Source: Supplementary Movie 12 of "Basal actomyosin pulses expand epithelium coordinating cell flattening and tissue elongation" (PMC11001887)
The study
The authors film the follicle cells, the epithelial layer around the growing oocyte in Drosophila egg chambers, late in oogenesis (stages 10B-12). They ask how actomyosin and focal adhesions behave at the basal side of these cells, which faces the extracellular matrix, as the egg chamber grows.

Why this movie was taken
It gives a close view of the basal surface in dissected, living egg chambers, with no perturbation stated, during a period the authors call the spreading phase. A companion movie shows an earlier period. Talin-GFP marks focal adhesions; Sqh-RFP marks Myosin-II (its regulatory light chain). Images are super-resolved, by random illumination microscopy. Three panels: left, Talin alone (grey); middle, Myosin-II alone (grey); right, merge, Talin green and Myosin-II red. The cross in the first merged frame gives the axes: anterior left, posterior right, dorsal up, ventral down. The printed clock runs from 0 to 150 s over 31 frames, about 5 s apart if evenly spaced. Scale bar 2 µm.

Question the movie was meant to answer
How are the focal adhesion and Myosin-II signals arranged at the basal surface, and do their positions, extent or brightness change over time, and if so in what direction?

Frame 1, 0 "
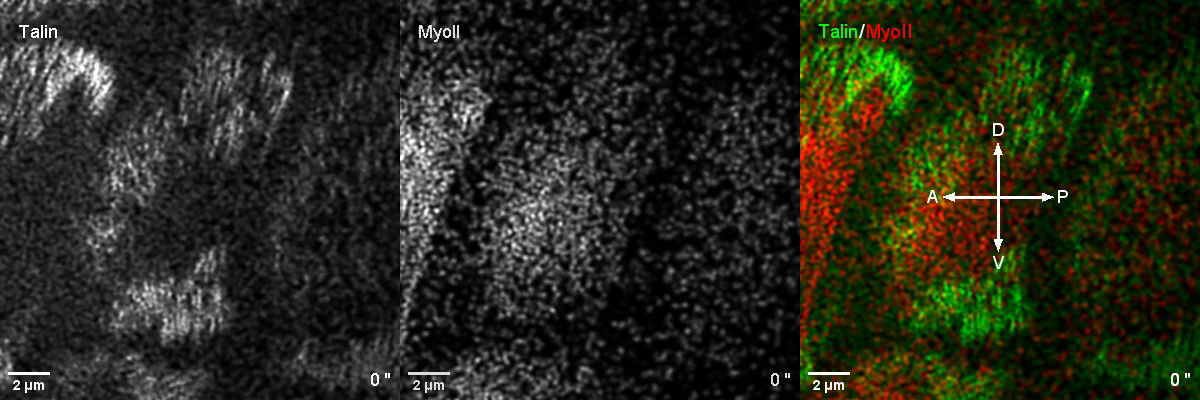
Each follicle cell presses its basal surface against the basement membrane that encases the egg chamber, and grips it through integrin adhesions. Talin links integrins to actin inside the cell. In earlier stages, basal actin is known to form parallel bundles running mostly dorsoventrally, around the chamber's circumference, and Myosin-II pulls on them so that the tension reaches the matrix through the adhesions. As the oocyte swells, each cell must cover more area without losing its grip. The movie asks whether adhesions and motors hold their places, or grow, shrink or shift, over two and a half minutes.

At the start, the two proteins occupy largely different zones. In the central cell, Myosin-II fills the middle of the basal surface as a dense field of puncta, while Talin gathers toward the periphery in patches on the dorsal, anterior and ventral sides. The anterior neighbour, only partly in view, has strong Myosin-II capped dorsally by bright Talin; the posterior cell is weak in both. Talin forms fine streaks close to the dorsoventral axis, probably adhesions aligned with the ends of actin bundles, which are unlabelled here. This fits a contractile centre anchored at its margins, with some overlap anteriorly. Cell outlines are inferred, and one frame cannot show whether cells are contracting or spreading.

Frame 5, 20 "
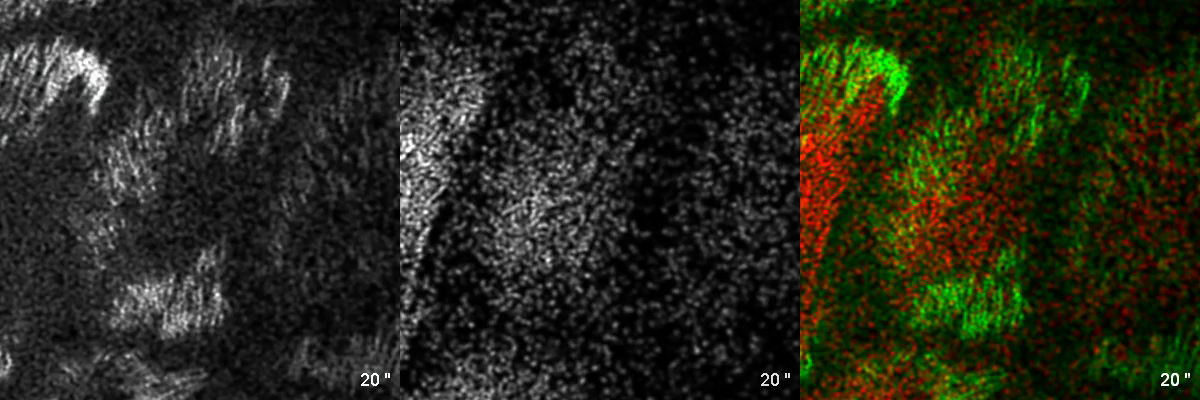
The cells keep their grip while the motor population within them turns over. Over these 20 s the main Talin patches stay put: the dorsal cap of the anterior neighbour and the central cell's dorsal, anterior and ventral adhesions remain in place, and the ventral patch keeps its outline and streaks. The adhesions therefore do not visibly slide or grow on this timescale, as expected if integrins hold them to the basement membrane. The lowest part of the central cell's anterior patch does look fainter, a possible local loss of Talin, though the change is small.

Myosin-II still occupies the middle of the central cell, but its puncta cannot be matched from one time to the next. Motors probably bind, move and leave within seconds, although noise in this grainy signal could add to the effect. Its field looks slightly looser, without a clear shift toward the adhesions. So far, nothing shows net contraction or spreading.

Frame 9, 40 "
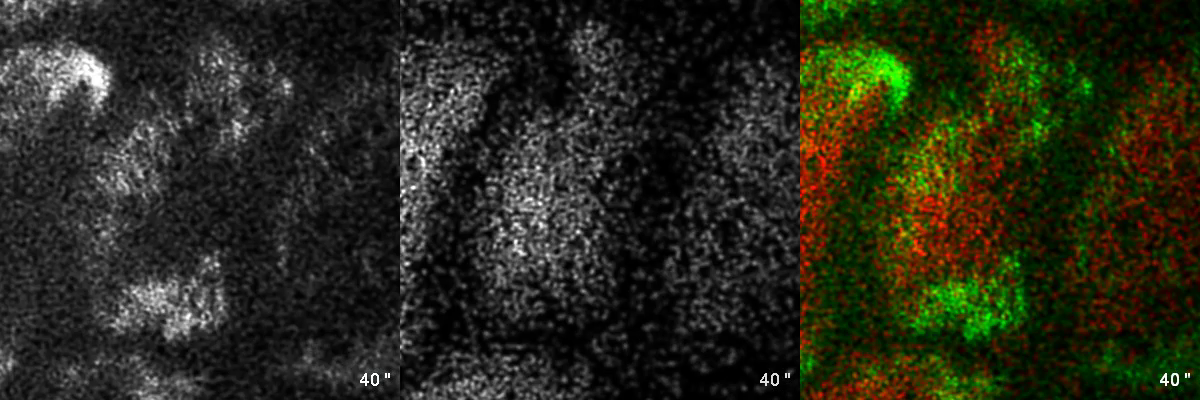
Myosin-II becomes more evident across the basal surface of the central and posterior cells, while the anterior neighbour starts to give up ground. In the central cell the motor field looks denser from about 30 s. It also extends dorsally, and by 40 s a Myosin-II cluster sits beside the dorsal adhesions, where signal was sparse at 20 s. The posterior cell's motor field gains strength and a clearer anterior edge. The anterior neighbour's Myosin-II weakens slightly, and its posterior margin draws back anteriorly by about 0.2-0.6 µm, away from the central cell. Neighbours therefore need not load motors in step, in line with the asynchronous basal myosin oscillations of earlier stages (PMC7961075). One rise is not yet a pulse.

The main Talin patches keep their positions. The ventral patch brightens by roughly a fifth, possibly because more load recruits Talin, while the strand at the posterior end of the dorsal patch fades. Talin's fine streaks blur in every patch at once at 40 s, which suggests a slight focus change; it could contribute to these brightness differences, but the dorsal and mid-cell motors were already rising at 30 s.

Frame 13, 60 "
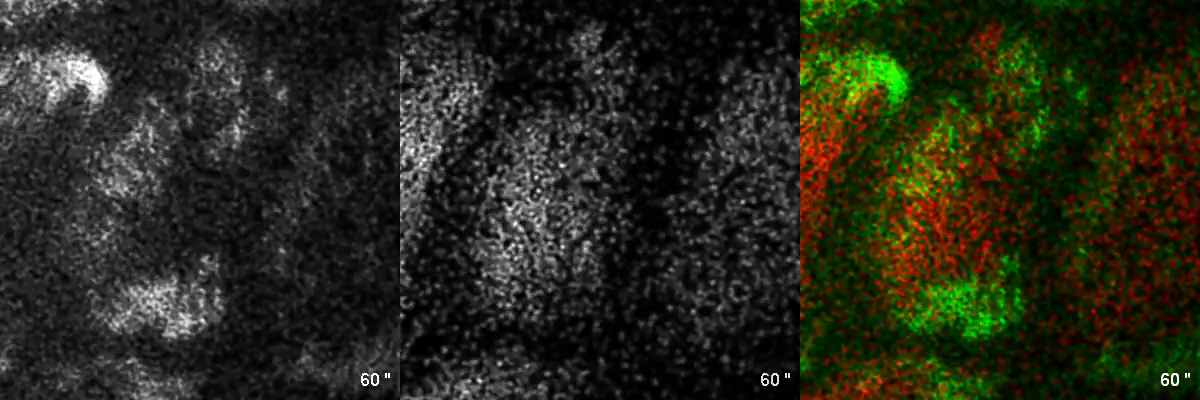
The central cell loads motors toward its ventral-anterior corner, and its ventral adhesions begin to extend the same way. Its Myosin-II rises steadily there from 40 to 60 s, and the field reaches the dorsal edge of the ventral Talin patch. That patch gains Talin at its anterior end, which lies about 0.4 µm further forward by 60 s, while the streaks in its middle stay in place. The cell therefore seems to add grip at the front of the patch instead of sliding the whole patch. Soft Talin also starts to appear anterior to the lowest part of the anterior patch.

The anterior neighbour keeps withdrawing its posterior margin, by about another 0.5 µm, so the motor-poor band between the two cells widens. The central cell's front has advanced only slightly, so the neighbour's retreat comes first. The motor cluster beside the dorsal adhesions persists but looks thinner. Motors probably bind and leave at different rates along the actin bundles, though flow along them would look the same because single puncta cannot be followed. Fine streaks partly return in the anterior patch while Myosin-II remains broad, so focus alone is unlikely to explain the earlier motor increase.

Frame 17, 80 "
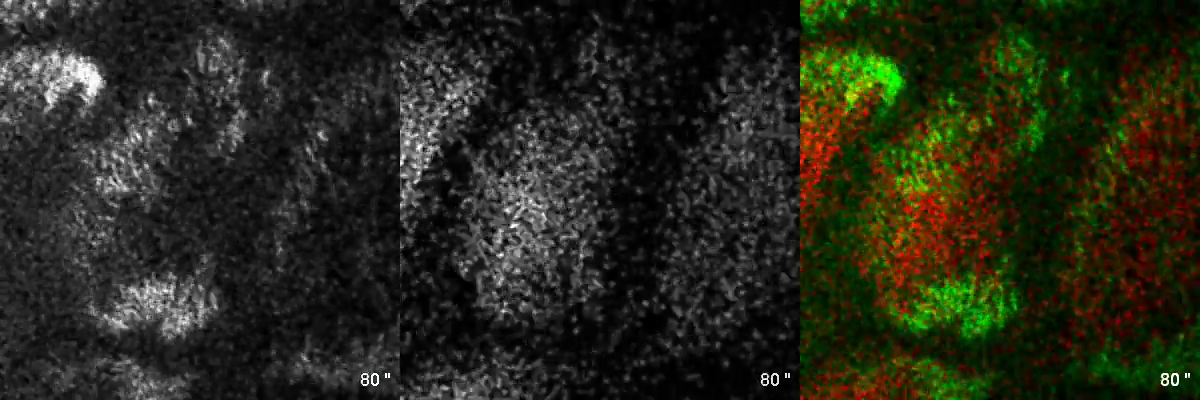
The central cell moves its contractile field anteriorly while its established adhesions stay fixed. The anterior edge of its Myosin-II advances by about 0.3-0.7 µm between 60 and 80 s, most clearly ventrally, and the motors thin along its posterior side. So the ventral-anterior gain I described earlier was the start of a directed change. Talin changes at the same ends: the ventral patch loses about 0.5 µm from its posterior end and the small spur above it, while soft Talin builds up anterior to the anterior patches. Streaks in the middle of the patches keep their places, which argues against drift of the whole sample. Gain at the front with loss at the rear suggests that the cell is remodelling its footprint forward.

The anterior neighbour goes on withdrawing its posterior margin. The cluster beside the dorsal adhesions thins, probably reflecting local motor release, although noise contributes.

The posterior cell shows its own grip more clearly: oblique Talin streaks line the anterior edge of its Myosin-II field at 65, 70 and 80 s. They fade at 75 s, when streaks soften in the other patches too, so small focus changes could explain this, and they need not be new adhesions.

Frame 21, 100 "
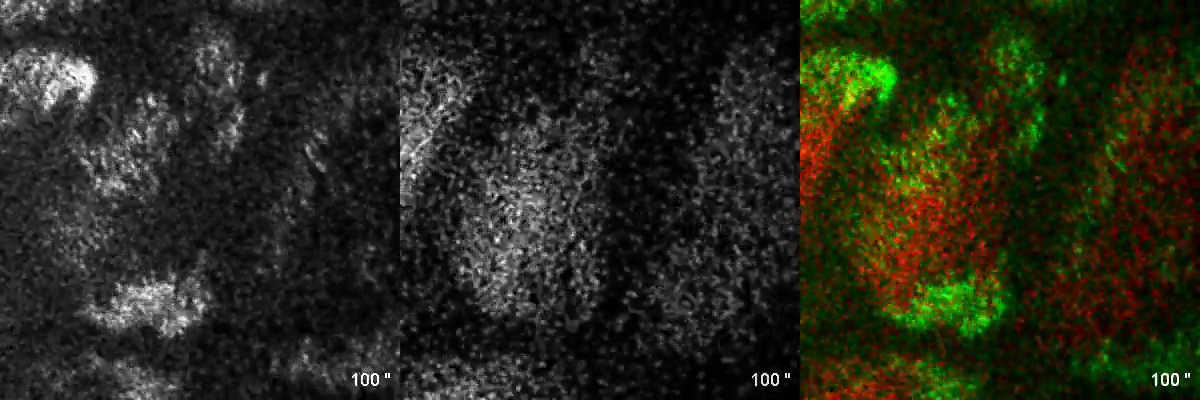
The central cell continues its forward remodelling, adding motors and grip anteriorly and losing them posteriorly. Its Myosin-II edge advances by another 0.3-0.6 µm, and motors strengthen in the ventral-anterior zone that was nearly empty at the start. Soft Talin strengthens beside this front, while the original lowest anterior adhesion fades. The posterior strand of the dorsal patch has almost gone, and the ventral patch keeps shortening from behind. Streaks inside the surviving patches stay where they were, so the apparent anterior shift of the patches comes from gain and loss at their ends, not from sample drift or adhesions sliding together.

The anterior neighbour pulls the posterior edge of its cap forward, so it vacates space as the central cell advances. Talin and Myosin-II overlap persistently along the ventral side of that cap, where contractile bundles may insert into adhesions. The posterior cell's oblique Talin streaks blur, then sharpen again by 100 s along the same anterior edge, so those adhesions probably persisted. Its weak ventral motor field begins to reach forward, toward the space behind the central cell.

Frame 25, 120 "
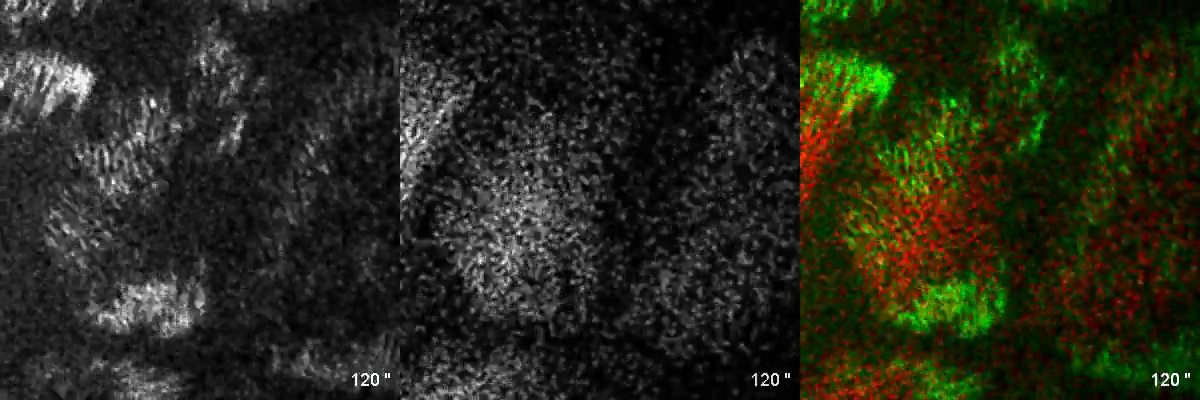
The central cell reveals how finely its grip is organised, and that part of this grip now stands further forward. From 105 to 115 s the Talin patches look smooth, then at 120 s sharp parallel streaks appear in nearly all of them at once. A return to the adhesion plane explains this sharpening better than sudden assembly across several cells. The streaks probably mark adhesions at the ends of individual actin bundles. They run near the dorsoventral axis in the anterior patch but more obliquely in the patch ventral to it, so pulling directions may differ within one cell. That lower patch lies about 1.5 µm anterior to the one seen at the start, whose site has faded. The cell has therefore probably replaced old adhesions with new ones at its front, which fits my early hint of local loss.

Myosin-II fills the advanced central field and its front gains slightly more. The posterior cell's ventral motor field extends anteriorly, by roughly 1 µm in this weak signal, narrowing the gap behind the central cell. At 120 s motors look looser dorsally in the central and posterior cells, while the anterior neighbour's stay strong. Motor release is possible, but the drop coincides with the focus shift.

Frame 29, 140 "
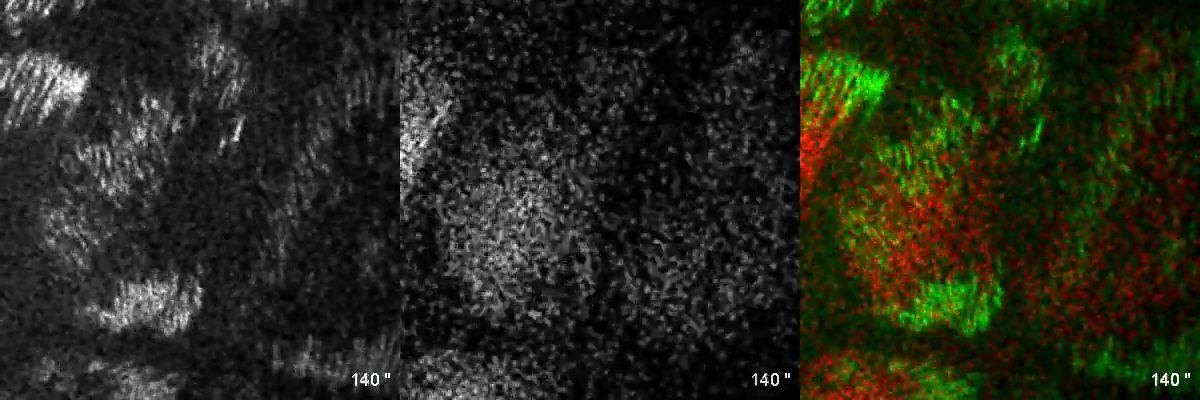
The cells hold individual adhesions in place while their footprints keep edging forward, more slowly than before. In the central cell the ventral Talin patch gains about 0.3 µm at its anterior end and loses about 0.4 µm at its posterior end, and the motor front creeps forward slightly. The anterior neighbour draws the posterior edge of its motor field forward by about 0.3 µm. Talin streaks within the patches stay sharp and stationary, so drift cannot explain these opposite changes at the two ends of a patch.

Motors remain sparse dorsally in the central cell: the loosening at 120 s did not reverse, and a small further drop follows at 135 s, leaving the densest motors from mid-cell toward the ventral patch. The posterior cell's Myosin-II also becomes sparser dorsally, while its ventral, forward-reaching part holds. Gross defocus is an unlikely cause at these times; local motor release is possible, as are bleaching and noise.

The posterior cell now shows its anterior adhesions as a nearly continuous row of oblique streaks, clearest from 130 s. They lie where streaks were seen before, so better visibility or modest Talin gain is likelier than a new row. In the anterior neighbour's cap, the streaks separate into regularly spaced bars, probably one per actin bundle.

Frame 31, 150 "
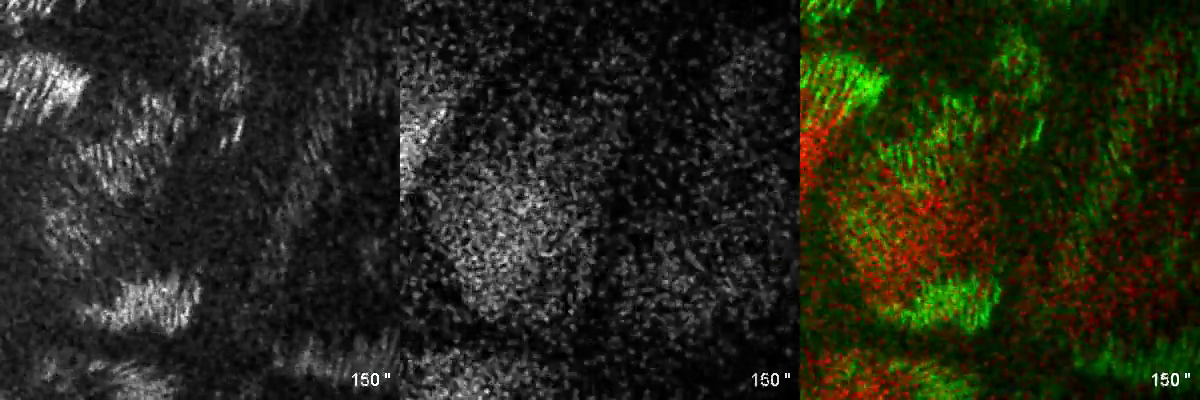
The cells end the movie anchored by streaks that no longer move, but with footprints that now lie further anteriorly. Over the last 10 s little changes: the central cell keeps a dense motor field from mid-cell to the ventral Talin patch and stays sparse dorsally, the anterior neighbour keeps strong Myosin-II below its Talin cap, and the posterior cell's field remains weak and patchy.

Over 150 s, the central cell has advanced the anterior edge of its Myosin-II by about 1.5-1.8 µm along most of its ventral half, and its ventral Talin patch has gained about 1.4 µm in front and lost about 1.6 µm behind. The anterior neighbour has withdrawn its posterior margin by a similar distance. Streaks in the middle of the patches stayed within about 0.3 µm, so adhesions do not slide; the cells probably add new ones in front and release old ones behind. This resembles crawling or directional spreading, though cell edges are unlabelled. Motors exchange throughout without a coordinated pulse. Basal myosin oscillations in stages 9-10 are modelled with periods of 6-8 min (PMC4759631), so this window cannot rule one out.

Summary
Follicle cells grip the basement membrane through Talin-bearing integrin adhesions grouped in patches near the basal margins, while Myosin-II fills the space between them, probably on unlabelled actin bundles. For the first 20-30 s this arrangement hardly moves. The anterior neighbour then starts to withdraw its posterior margin, and from about 50-60 s the central cell extends its Myosin-II field and its Talin anteriorly while losing both posteriorly. By 150 s its motor front has advanced about 1.5-1.8 µm in its ventral half. Its ventral Talin patch has gained about 1.4 µm in front and lost about 1.6 µm behind, the lower anterior patch has been replaced by one about 1.5 µm further forward, and the posterior strand of the dorsal patch has vanished.

Individual Talin streaks that persist stay within about 0.3 µm, so drift does not explain the shift. Each cell gains in front and loses behind, which also argues against simple tilt of the focal plane. Motors rise beside the dorsal adhesions by 40 s and thin there afterwards.

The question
Talin forms streaked, mostly peripheral patches and Myosin-II a broad field between them, with limited overlap along shared edges, throughout. Both change in one direction: anteriorly. Adhesions stay fixed individually while patches gain Talin at their anterior ends and lose it at their posterior ends; the motor field follows the same course. The central cell's footprint moves more clearly than it grows, so net spreading is not established, because cell outlines are unlabelled. Brightness fluctuates locally without a sustained common trend, and focus shifts near 40 and 105-115 s limit comparisons. A companion spreading-phase movie with labelled actin also shows motor fields moving anteriorly at both ends, whereas in the pre-wave Talin movie the central motor field brightens with its anterior and posterior edges nearly still.

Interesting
1. The central cell remodels its grip like a crawling cell: new Talin in front, loss behind, fixed streaks between. Confidence is high for the directional change, moderate for assembly and disassembly as its cause. Photoconvertible Talin with a membrane marker, plus labelled Collagen IV as a fixed reference, would test it.

2. The anterior neighbour's rear withdraws before the central cell's front advances, so the motor-poor band between them first widens from about 2.5 to 3.4 µm, then partly closes. The posterior cell's ventral field likewise reaches forward after the central cell's rear has begun to retract. Retreat of one cell may free matrix for the next. Confidence is moderate for the order, low for cause, and the posterior signal is weak. Stalling one cell optogenetically would show whether its follower stops.

3. Talin streaks resolve into roughly regular bars whose angle differs between patches at 120-150 s, so pulling directions may vary within one cell. Confidence is good for the streaks, low for their link to tension. Co-imaging F-actin and cutting single bundles by laser would test whether the bars align with force.

